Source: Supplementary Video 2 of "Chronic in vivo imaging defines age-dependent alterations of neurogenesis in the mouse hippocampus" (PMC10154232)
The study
The authors follow single neural stem cells and any descendants over months in the dentate gyrus of living young (2-month-old) and middle-aged (12-14-month-old) mice, by two-photon microscopy through an implanted hippocampal window, to compare their behaviour between ages.

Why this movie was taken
It is the example from a middle-aged mouse that corresponds to Figure 1j. Gli1-CreERT2::Rosa26-LSL-tdTomato mice received tamoxifen (180 mg/kg), which sparsely and permanently labels Gli1-expressing stem cells and anything they produce with tdTomato. Mice were under isoflurane during imaging. Grey levels appear inverted, so dark is tdTomato signal. The movie opens with a title card; the last frame is labelled d112 (days after induction) and z-stack 19. z step in the study 5 µm. It is unclear from the material seen how frames are divided between days and z planes, so successive frames may differ in depth as well as time. Scale bar 20 µm.

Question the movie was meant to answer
What does a labelled stem cell in the middle-aged hippocampus, and any cells derived from it, do over the imaging period?

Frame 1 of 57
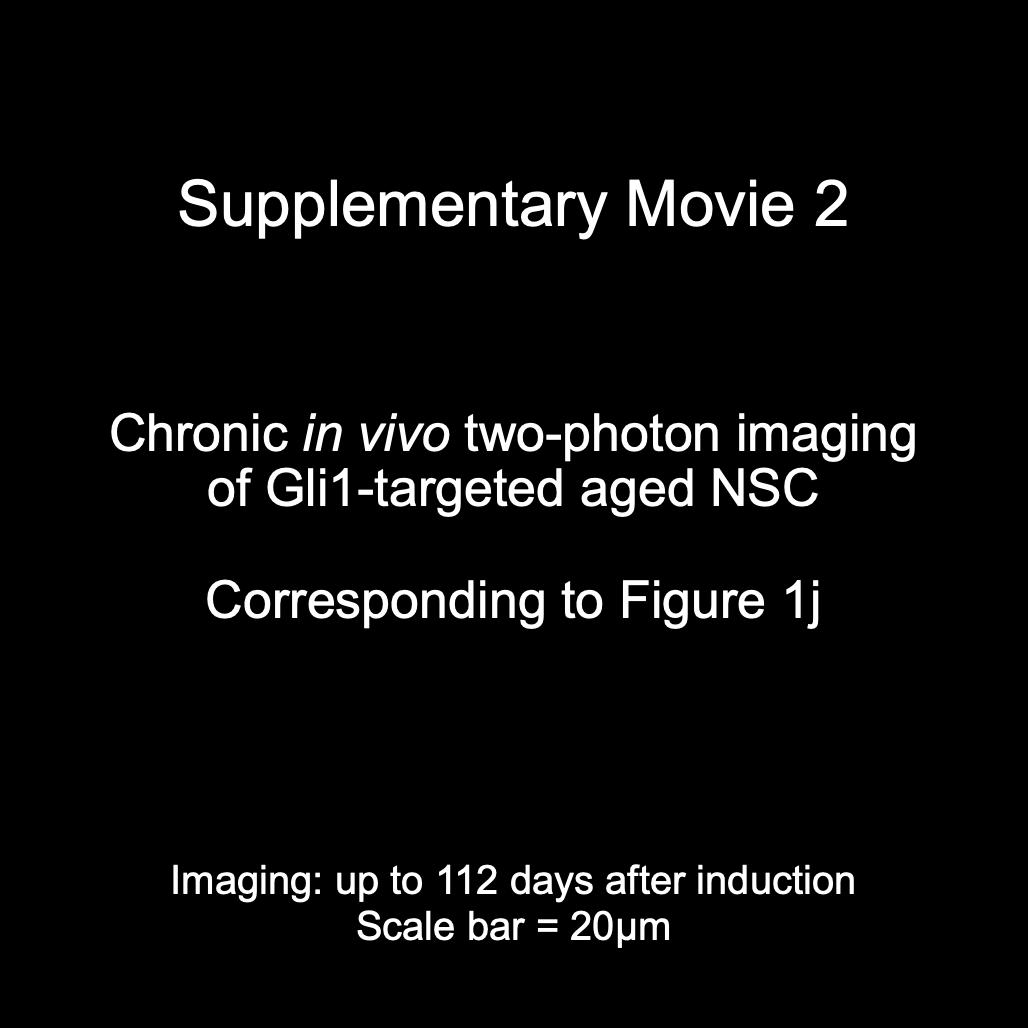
The system is the adult stem cell niche of the dentate gyrus, where radial glia-like neural stem cells keep their somata in the subgranular zone, send a process through the granule cell layer and branch finely in the molecular layer. In other work, most of these cells are quiescent at any moment, held there by signals such as BMP and Notch. Once activated, they divide to renew themselves or to produce intermediate progenitors, whose progeny largely die within days while survivors mature into granule neurons over weeks. With age, the pool shrinks and the remaining cells generally enter division less often.

Gli1 reports Hedgehog signalling, and Gli1-targeted stem cells are known from earlier imaging to include long-lived, self-renewing ones. Tamoxifen lets CreERT2 remove the stop cassette once, so tdTomato becomes a heritable mark: any daughter carries it, even after losing Gli1 expression. Sparse labelling should let a single clone be followed, though a neighbouring labelled cell could be mistaken for kin.

The experiment asks whether a middle-aged stem cell rests, divides, differentiates or loses its progeny. The opening card shows no tissue, only that an aged Gli1-targeted stem cell was followed up to 112 days after induction, so its starting state is still unknown.

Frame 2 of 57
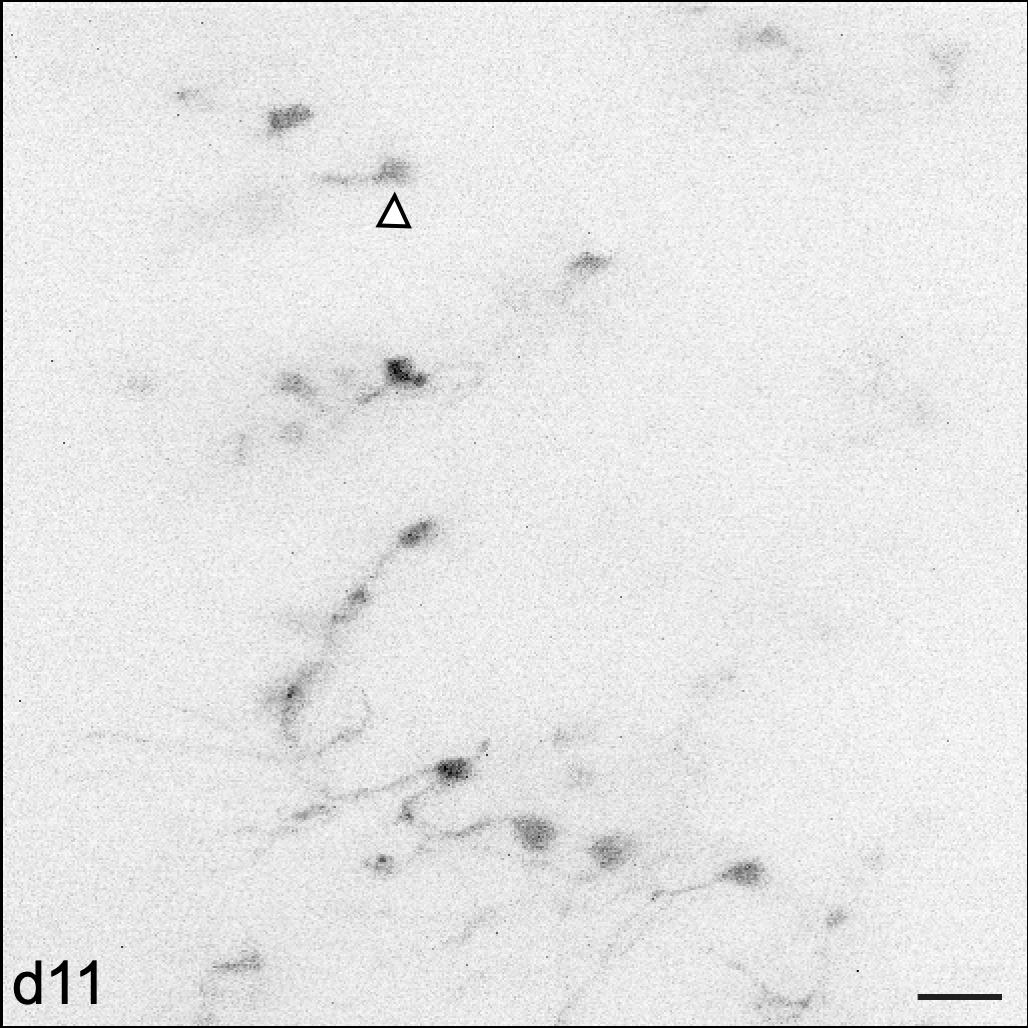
By day 11 after induction, CreERT2 has recombined the reporter and tdTomato has built up enough to show stem cells in their niche. The arrowhead marks the cell being followed: a single small soma, roughly 10 µm across, extending one process to one side. This polarity fits a radial glia-like stem cell, and many neighbouring labelled cells send their processes in broadly the same direction, probably toward the granule cell and molecular layers.

No labelled sibling touches the marked soma, so the cell may still be resting. A division within these first 11 days, or a daughter above or below this plane, cannot be excluded, and its faint signal may only mean that it lies partly out of focus.

The earlier expectation of easy clonal tracking needs tempering: a dozen or so labelled somata share this field, the nearest about 30 µm from the marked cell, so kinship will have to come from following cells closely over time, not from proximity alone.

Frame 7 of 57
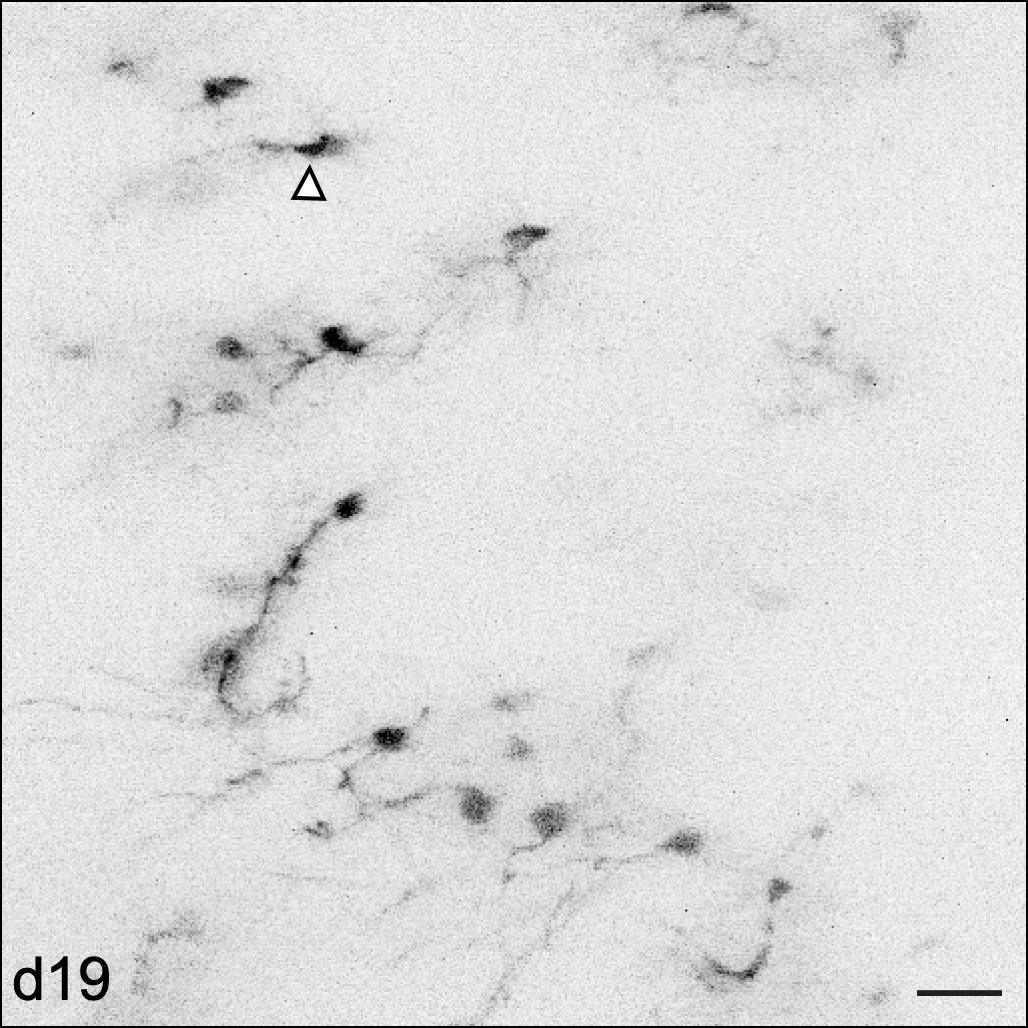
The marked cell stays in place from day 11 to day 19 and keeps its radial process, but labelled material comes and goes on the opposite side, so the cell is less quiet than its fixed position suggests. On day 16 a faint, broken extension reaches about 25 µm from the soma. On days 17 and 18 a broad pale lobe tapers out to about 20 µm. By day 19 this has shrunk, leaving an elongated dense region beside a paler lobe. The stem cell could be extending and withdrawing a short second process, or a daughter pressed against it could be changing shape after a recent division; a small depth shift could mimic either. No gap separates two somata, so division remains a guess.

Its stronger tdTomato signal on some days does not indicate activation, because labelled neighbours brighten and fade with it, as imaging depth or quality would produce.

The surrounding labelled cells hold their relative positions, and several keep recognisable long processes. That persistence suggests a largely stable niche over these eight days and makes the marked cell's identity secure, though a daughter outside this plane could still be missed.

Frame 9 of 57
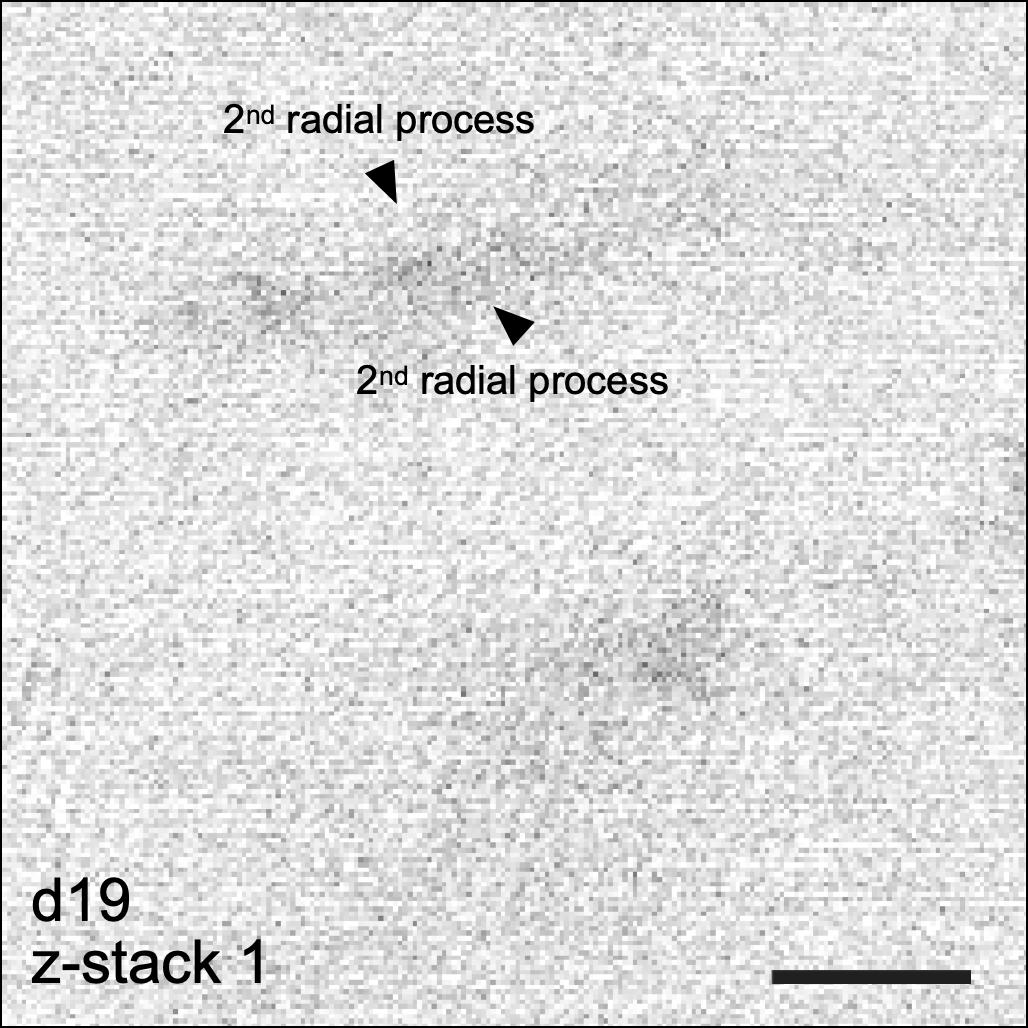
No biological time passes here: this is still day 19, now a single optical plane at one end of the stack through the marked cell's territory. The plane probably crosses its fine distal branches, because only weak, diffuse tdTomato lies along the path its process takes away from the soma; a similar haze lies near a labelled neighbour's process.

The authors mark two "2nd" radial processes here. In their companion example of a middle-aged stem cell, the same label points to the finer branches into which one main process splits, so these arrows most likely mark two secondary branches of one arbor. That architecture matters because a branched radial process is the signature of a stem cell rather than of a short-lived progenitor. Two apposed shafts from sister cells could look similar, and this plane resolves neither a shaft nor a soma.

The marked branches run on the same side as the process already seen, so they do not explain the labelled material opposite it on days 16 to 19. Deeper planes must show whether they join one shaft and one soma.

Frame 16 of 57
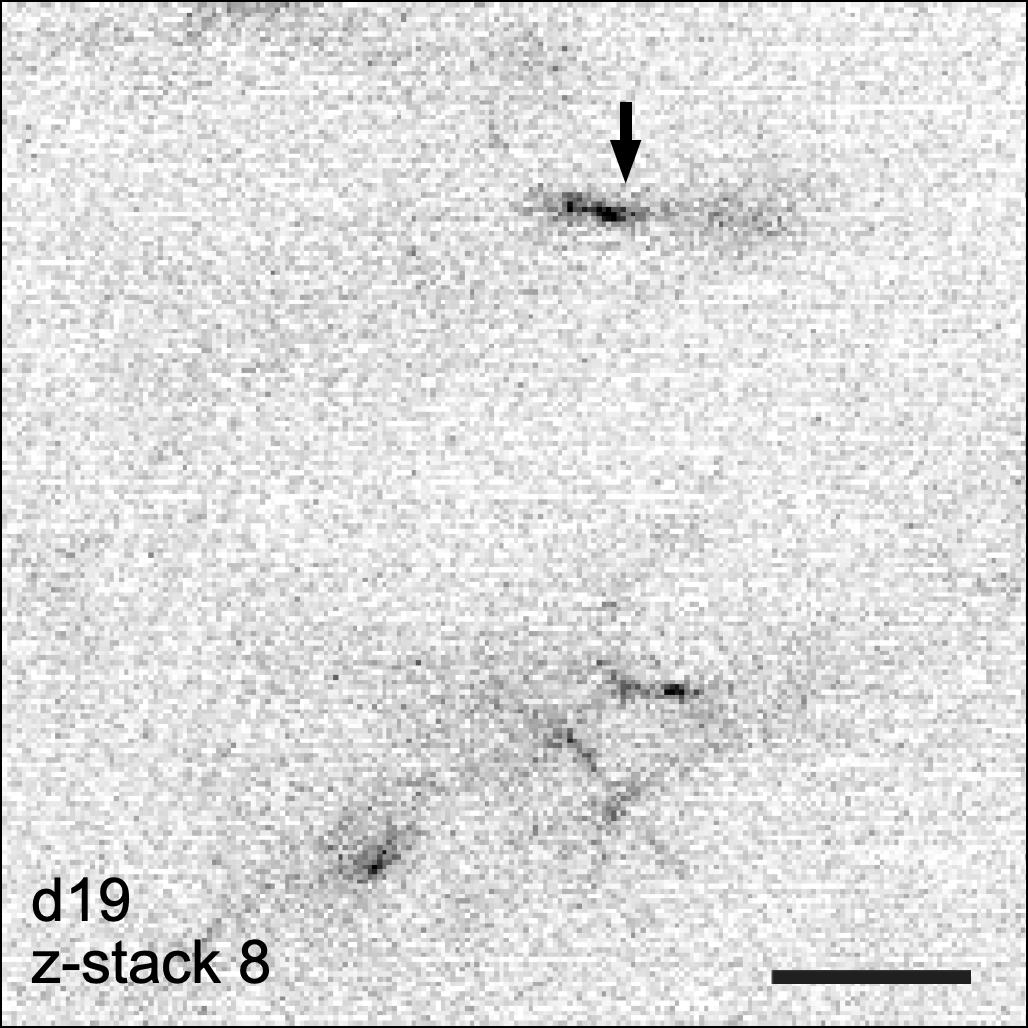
Day 19 continues, so the stem cell is not changing here; seven 5 µm steps, about 35 µm, instead follow its arbor inward from the fine endings. The diffuse haze resolves into at least two thin strands, which converge at planes 5-6 on a dense node the authors mark as the first radial process. By plane 8 the strands have gone and only a narrow, strongly labelled segment remains, too slim to be a convincing soma.

This fits a radial glia-like cell whose primary shaft splits into finer branches, probably for sampling signals from a wider territory, and it supports reading "2nd" as second-order branches. Branching alone does not imply division, though two closely apposed shafts from sister cells could look similar. The faint patch beyond the shaft may be another process entering focus. Cell number must come from deeper planes, where somata should appear.

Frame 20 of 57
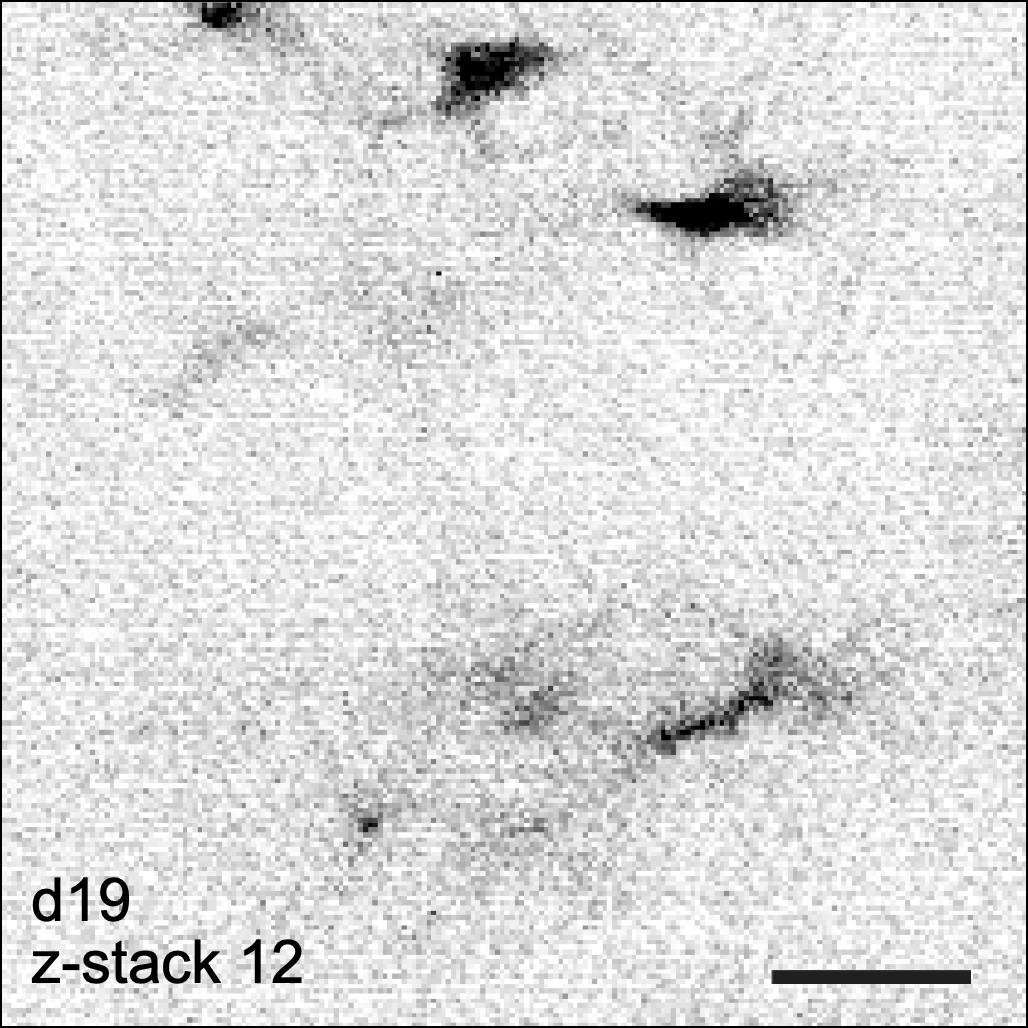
No biological time passes: four more planes on day 19, about 20 µm, follow the stem cell's first radial process down to its cell body. The shaft slants as it descends, then widens at planes 11-12 into a dense, tapered body, as expected for a radial glia-like cell with its soma in or near the subgranular zone. The faint patch beyond the shaft, which I suggested was another process, now looks more like out-of-focus light from this deeper body.

At plane 12 a paler, textured lobe with a faint thin extension lies directly against the dense body, matching the two-part shape seen earlier on day 19. It could be a closely apposed daughter centred deeper, or the far side of one soma; no gap separates them, so division remains unproven.

A labelled neighbour's branches also converge on a single shaft, supporting branching as ordinary stem cell architecture. Another labelled soma, about 27 µm away, comes into focus separately, so its kinship is unknown. A faint oblique strand also appears about 55 µm away, beneath the marked cell's distal branches but no longer connected to them; it probably belongs to a further labelled cell.

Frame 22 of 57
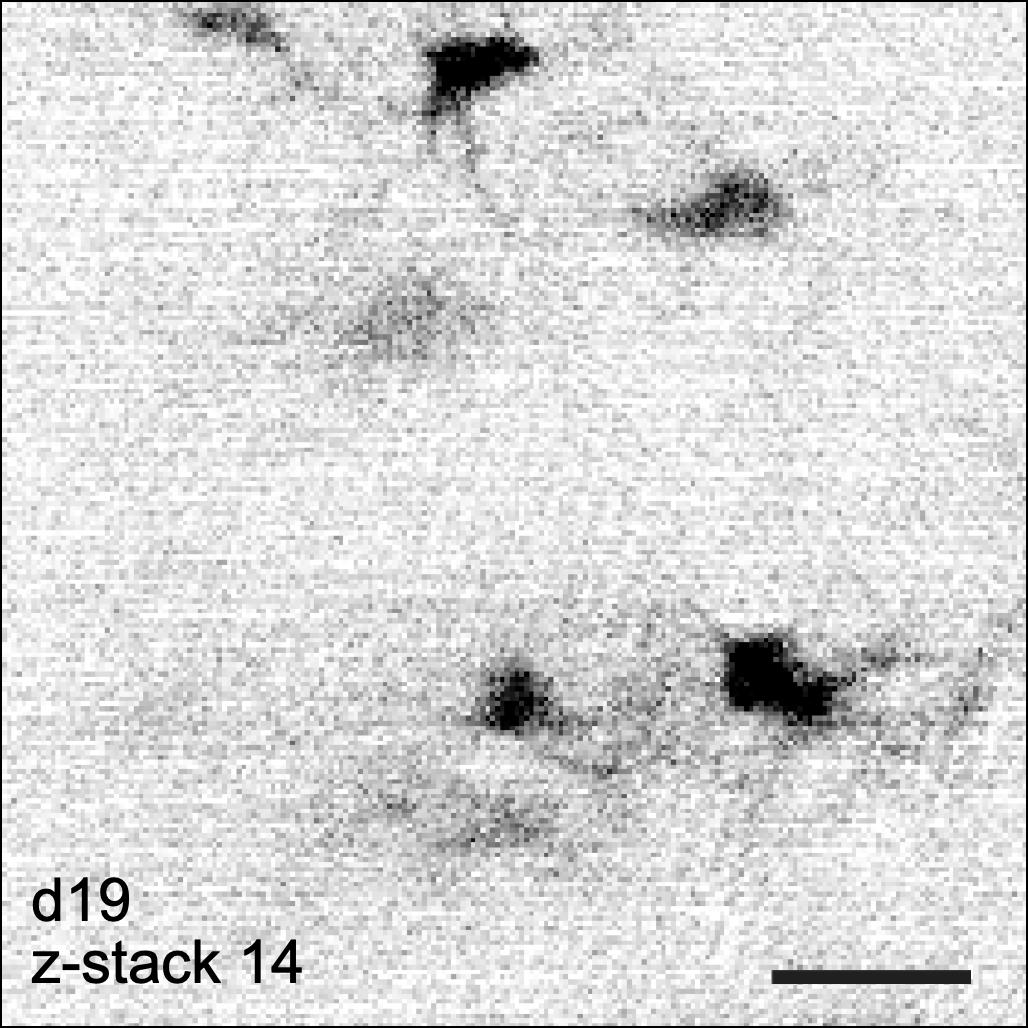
No biological time passes; two more planes on day 19 (about 10 µm) carry the view through the marked cell's body. The dense tapered part loses tdTomato signal by plane 14, while the lobe behind it fills in as a rounded body about 10 µm across, with the taper persisting as a pale extension toward the process. This reads most simply as one stem cell whose slanted shaft widens into a deeper soma, so what I called the dense cell body at plane 12 was probably mostly the shaft's base. Two stacked sisters would also shift this way, and no gap decides it.

A second, weakly labelled cell body, about 11 by 6 µm, gathers about 35 µm away, beneath the region the marked cell's branches cross. The oblique strand of the shallower planes bends toward it, so that strand is probably its process. It has its own soma and process, and haze under the marked arbor therefore cannot all be credited to the marked cell.

A neighbour about 45 µm away gives way from shaft to a two-lobed soma, so a lobed outline is not specific to division. Another soma with a curving process comes into focus about 25 µm from that neighbour; its kinship is unknown.

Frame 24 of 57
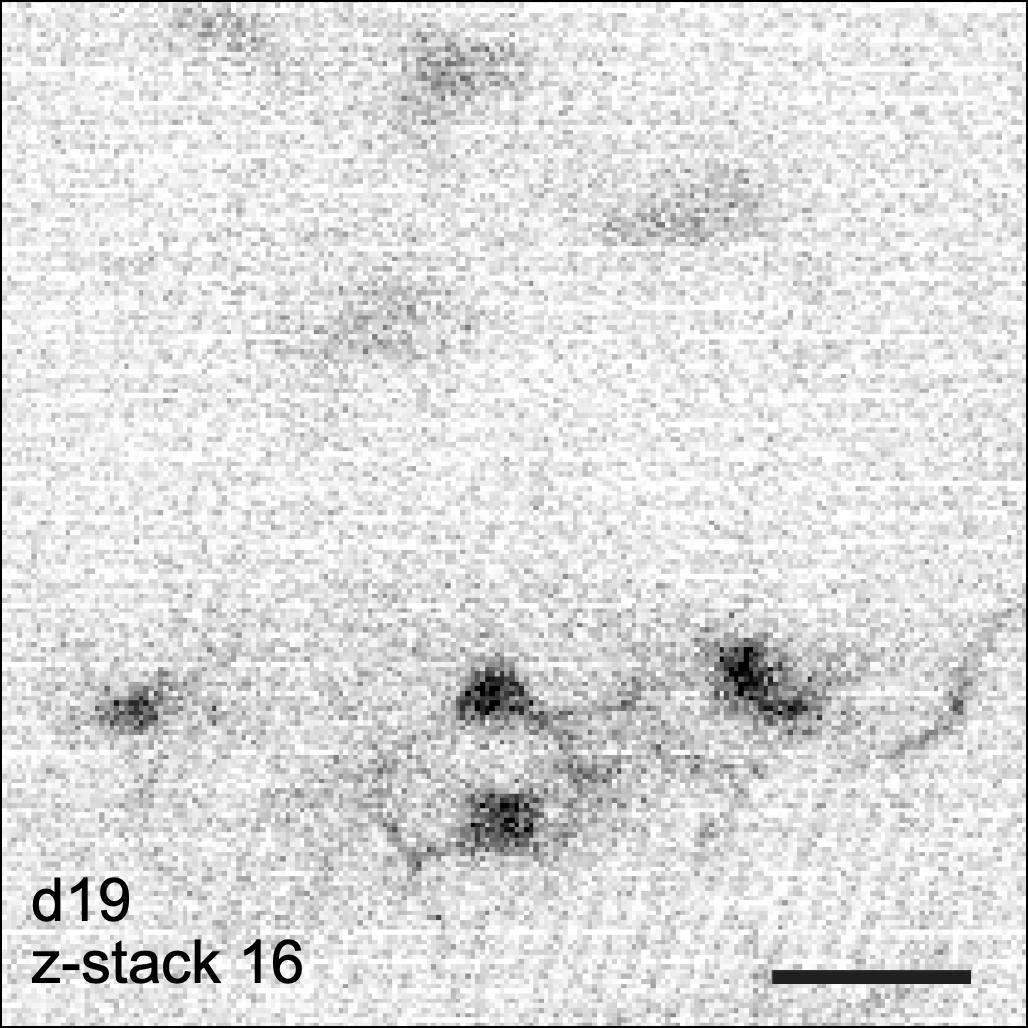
No biological time passes; two more planes on day 19 (about 10 µm) pass through the deep side of the marked stem cell. Its body fades to a broad haze and no second soma comes into focus beneath it, which weakens the stacked-sisters idea and favours one undivided cell with a slanted shaft. A daughter pressed side by side within the body, or one lying below plane 16, remains possible.

The weakly labelled second cell, about 35 µm away, reaches its strongest signal at plane 15, as the marked cell is already fading, so it is a separate and slightly deeper cell rather than part of the marked cell's arbor. Its kinship is unknown.

Other labelled cells sit deeper. A soma sharpens at planes 15-16 about 13 µm from the cell with the curving process, whose process now appears to fork, and a small one emerges about 35 µm away. The somata therefore lie at staggered depths, perhaps because the subgranular zone is tilted through the stack. The nearby pair could be kin or separately labelled. The deeper one has a curved process and a fine meshwork around it; it could be an astrocyte, since Gli1-driven labelling is known to include some, or a progenitor.

